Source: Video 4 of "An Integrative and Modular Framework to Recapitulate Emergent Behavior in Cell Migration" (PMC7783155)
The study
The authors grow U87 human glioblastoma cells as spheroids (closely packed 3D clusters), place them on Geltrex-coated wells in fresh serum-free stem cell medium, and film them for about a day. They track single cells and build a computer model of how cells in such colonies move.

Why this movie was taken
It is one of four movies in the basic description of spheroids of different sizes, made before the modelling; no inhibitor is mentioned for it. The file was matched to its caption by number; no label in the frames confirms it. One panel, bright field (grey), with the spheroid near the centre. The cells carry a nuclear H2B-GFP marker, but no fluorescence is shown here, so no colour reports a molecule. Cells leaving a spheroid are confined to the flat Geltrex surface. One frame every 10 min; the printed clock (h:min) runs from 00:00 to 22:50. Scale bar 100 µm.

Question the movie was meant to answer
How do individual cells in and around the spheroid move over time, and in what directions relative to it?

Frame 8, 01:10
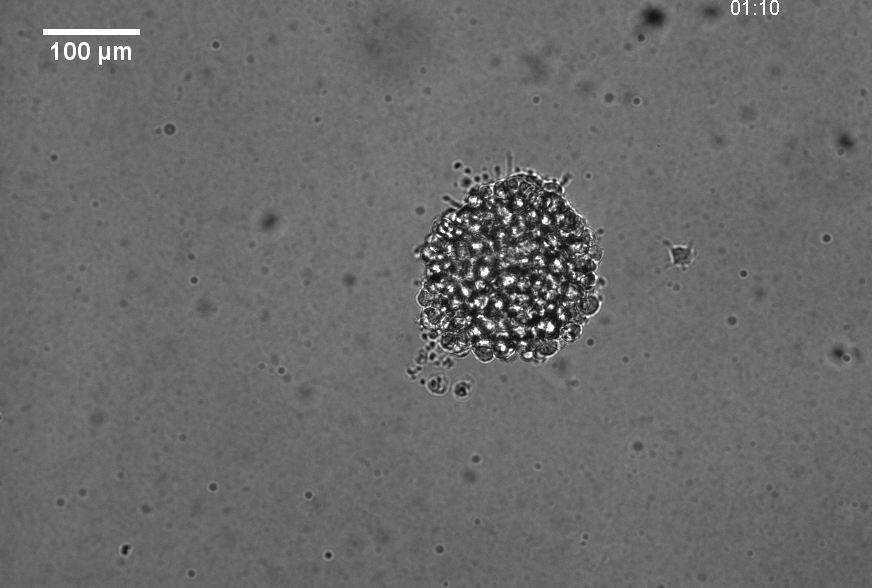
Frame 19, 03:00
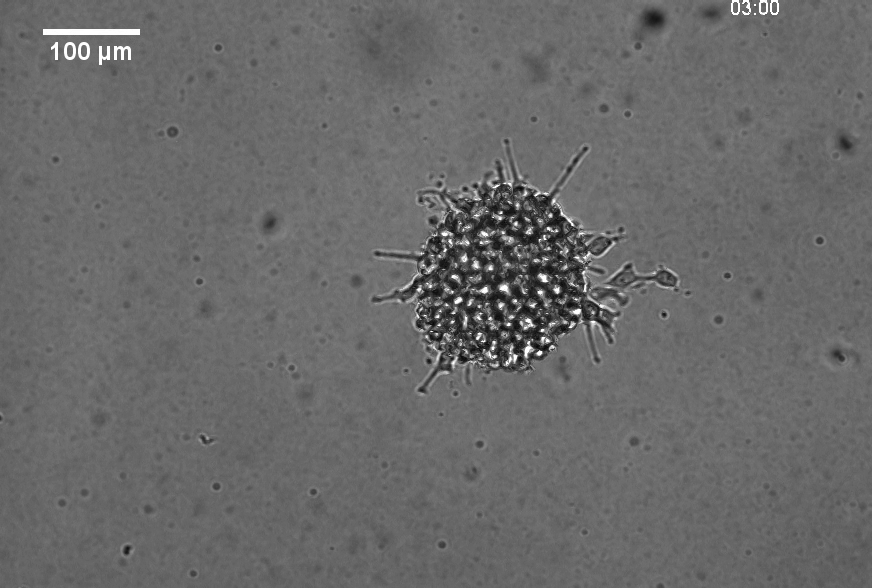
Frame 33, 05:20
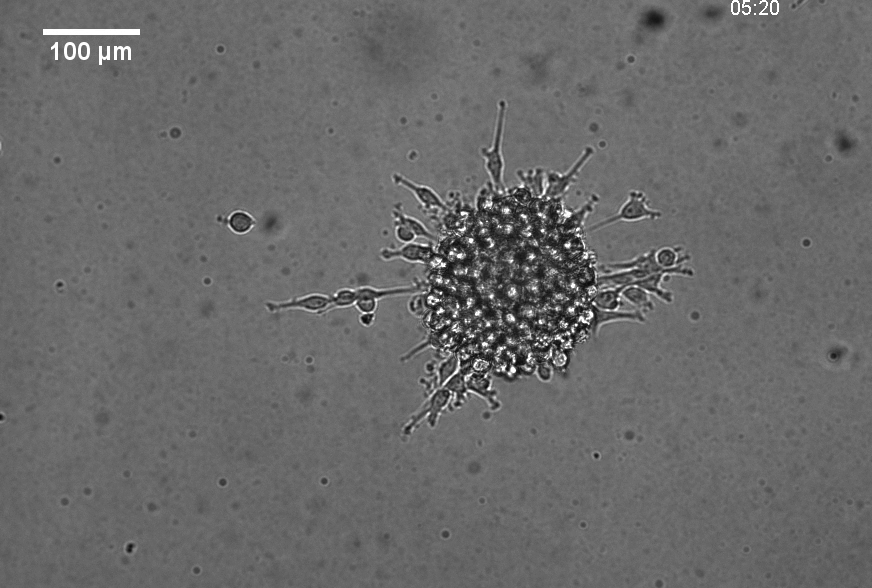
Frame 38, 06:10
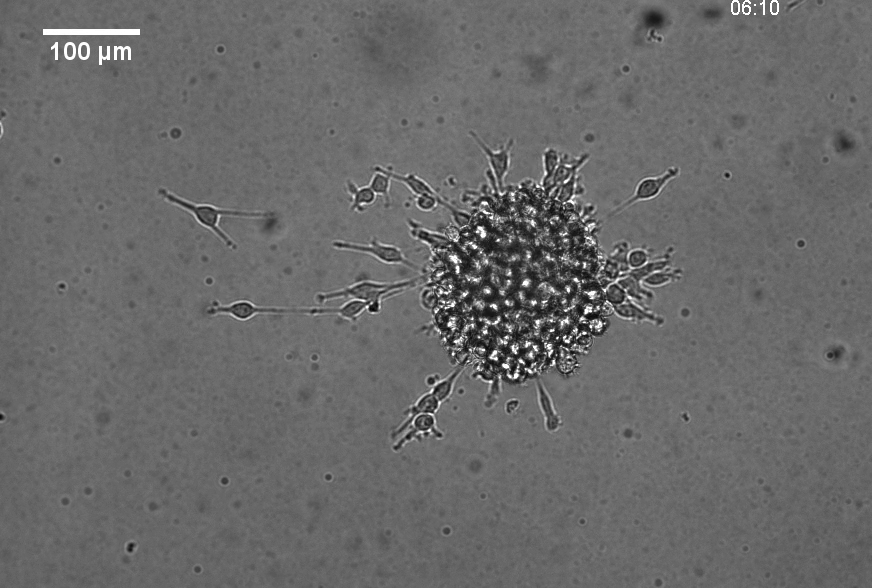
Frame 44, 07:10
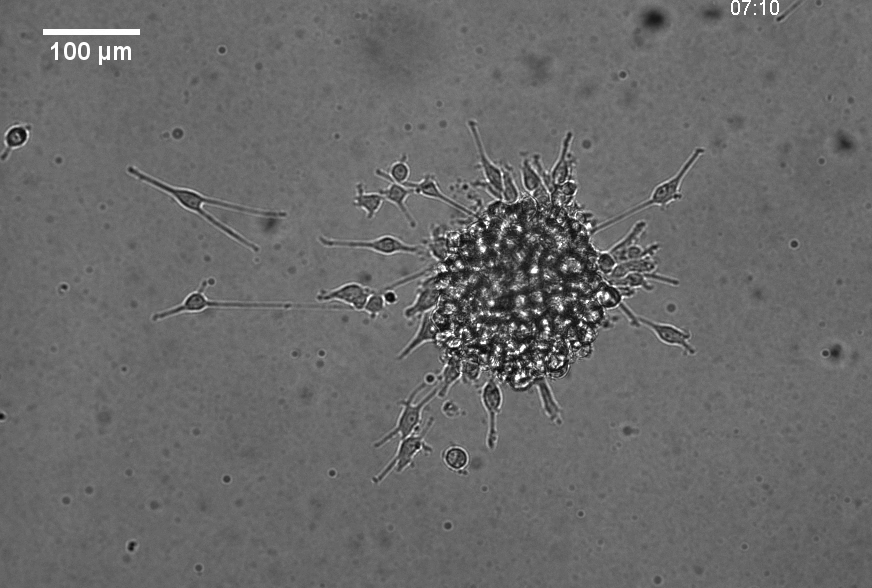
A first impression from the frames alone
The colony hauls the matrix inward, so the cells migrate over a moving substrate. Seen: specks in the gel move toward the spheroid from several sides and move less with distance. Gel starting 100–165 µm out travels tens of µm, fastest before about 10:00 and slower later. Known: U87 spheroids contract collagen. Inference: summed cell traction drags the gel, creating radial tension and biasing tracks measured in the fixed view, so outward migration is underestimated. The later slowing could mean stiffening, exhausted slack or weaker net traction. The background treats Geltrex as a flat surface and does not mention this.

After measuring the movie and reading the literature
Tumour clusters drag their gel floor inward
In four of four movies the gel around brain-tumour cell clusters creeps toward the cluster from all sides, so cells crawling outward walk on a floor moving the other way, although in the four cells measured this changed their journeys only modestly.

No cell-free or inhibitor movie exists, so the force behind this motion is inferred. The motion itself is clear. Averaging early frames turns the gel's specks into streaks radiating from the spheroid, and with cells masked the velocity field points at the spheroid from every side. In the main movie 456 of 456 moving specks went inward; those starting 100-165 µm from the rim moved a median of 44 µm before most were lost under cells. Near the rim the gel creeps at 7.5-10 µm/h in the first hours, less with distance, slowing mainly after 10 h. It is not drift or zoom: the convergence point lies 17 µm from the spheroid and 91 µm from the image centre, and synthetic shifts are recovered. It is present in the first frame pair, before long protrusions.

Three of three sister movies repeat it, at 8.9, 4.3 and 1.7 µm/h against 8.7 here. Video 1 is the weakest: 501 of 583 specks inward, and almost no flow after 8 h. The two large colonies pull harder than the two small, but the small ones differ 2.5-fold at similar size. Cell coverage predicts faster inflow by sector in only two of four movies. Collective pulling on a soft gel is the simplest reading; surface tension, proposed for glioblastoma spheroids in collagen (PMC11069407), is not excluded.

The consequence is narrower than first suggested. Four of four hand-tracked cells moved outward at 19-51 µm/h on gel moving inward at 2-5 µm/h, so fixed-view tracks miss 4-20% of their travel over the gel. The paper's headline event here, return to the colony, is not passive carriage in the two cells tested: the red-arrow cell of Fig. 1D came back 226 µm while gel there moved about 13 µm, with its identity checked frame by frame through its fastest step. Colony-average invasion velocities in Fig. 5H are about 3-8 µm/h, similar in size to the gel speed; but these averages include cells inside the spheroid, so the bias on them is untested. Tension and the cause of slowing were not testable.

The paper says environmental mechanics were not considered and reports no gel motion in the text read, Figs 1-5 or the supplement.

The phenomenon is known. U87 spheroids in collagen were mapped by bright-field PIV (PMC7192581), CT26 spheroids pull collagen inward and the moving reference frame was noted (PMC4896628), and endothelial cells haul Matrigel from its surface (PMC6327038). What is new is the case: an unreported moving substrate in a Geltrex migration assay.

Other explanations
1. Elastocapillary or wetting pull at the spheroid surface instead of active traction. For: inflow at 0 h, before long protrusions. Against as sole cause: inflow lasts over 10 h; the main core stays at 102-105 µm for 2 h and later grows, though the cited work finds contraction even when spheroids expand, so this does not exclude it. About 25% as main force.
2. Stage drift, zoom or registration. Against: opposite directions on opposite sides, centre follows the spheroid, drift about 0.5 µm/h. <1%.
3. Medium convection carrying debris. Against: fine texture correlated 0.66-0.79 over 1 h, as in a solid. <2%.
4. Cell-free gel settling or shrinking. Against: centred on each spheroid; nearly stops in Video 1 while filming continues. No cell-free control. About 4%.
5. Gel transport explains the re-clustering that the paper attributes to chemotaxis. Tested in 2 returning cells: 226 µm against 13 µm of gel motion (6%) for the red-arrow cell of Fig. 1D, 80 against 8 µm (10%) for another. Rejected as main cause for those two; other returning cells not tracked. The red cell was followed frame by frame through its fast inward step at frames 69-71.

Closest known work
Nearest: PMC7192581 (passages opened): U87 and A172 glioblastoma spheroids in collagen, bright-field PIV of markers, inward deformation field growing over hours, collective contractility. Same cell line and method; differs: embedded in 3D collagen, not on Geltrex.
PMC4896628 (passages opened): collagen pulled toward spheroids from 3 h, decreasing with distance, later declining; discusses cells' gel reference frame moving inward. Differs: CT26 in collagen.
PMC11069407 (passages opened): glioblastoma spheroids contract collagen before cells migrate; elastocapillary explanation. Same early onset; differs: embedded in collagen.
PMC13768457 (passages opened): MDA-MB-231 spheroids in a basement-membrane-extract assay, centripetal landmarks at mean 2.9 µm/h with and 47.1 µm/h without invasion matrix.
PMC6327038 (passages opened): endothelial cells on Matrigel haul in beads, with limited recovery; same surface geometry, different cells.
Not readable: PMC1366562. Gordon 2003 seen only as a reference title; not tested.
Left as new: U87 spheroids on a Geltrex surface, in these movies, and its size against a migration score that ignores it.

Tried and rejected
Gel transport as the main cause of cell return: 6% and 10% in 2 of 2 cells. Lone cells as comparable pullers: residual convergence within 80 µm 0.04-1.15 µm/h against spheroid-driven 0.5-6; beyond 2 SE at 3 of 5 sites, so small but perhaps not zero. Texture contrast as a compaction readout: no clear change. Spheroid shrinkage as driver: core radius did not fall in the first 2 h. Sector test of cell coverage: not significant in 2 of 4. PMC7182581 was a wrong id. Limits: cells tracked by hand from overview frames, several-pixel accuracy, one movie; gel speed under a cell is taken from unmasked gel within 110 px; specks near the rim are lost under cells, so totals there are truncated.

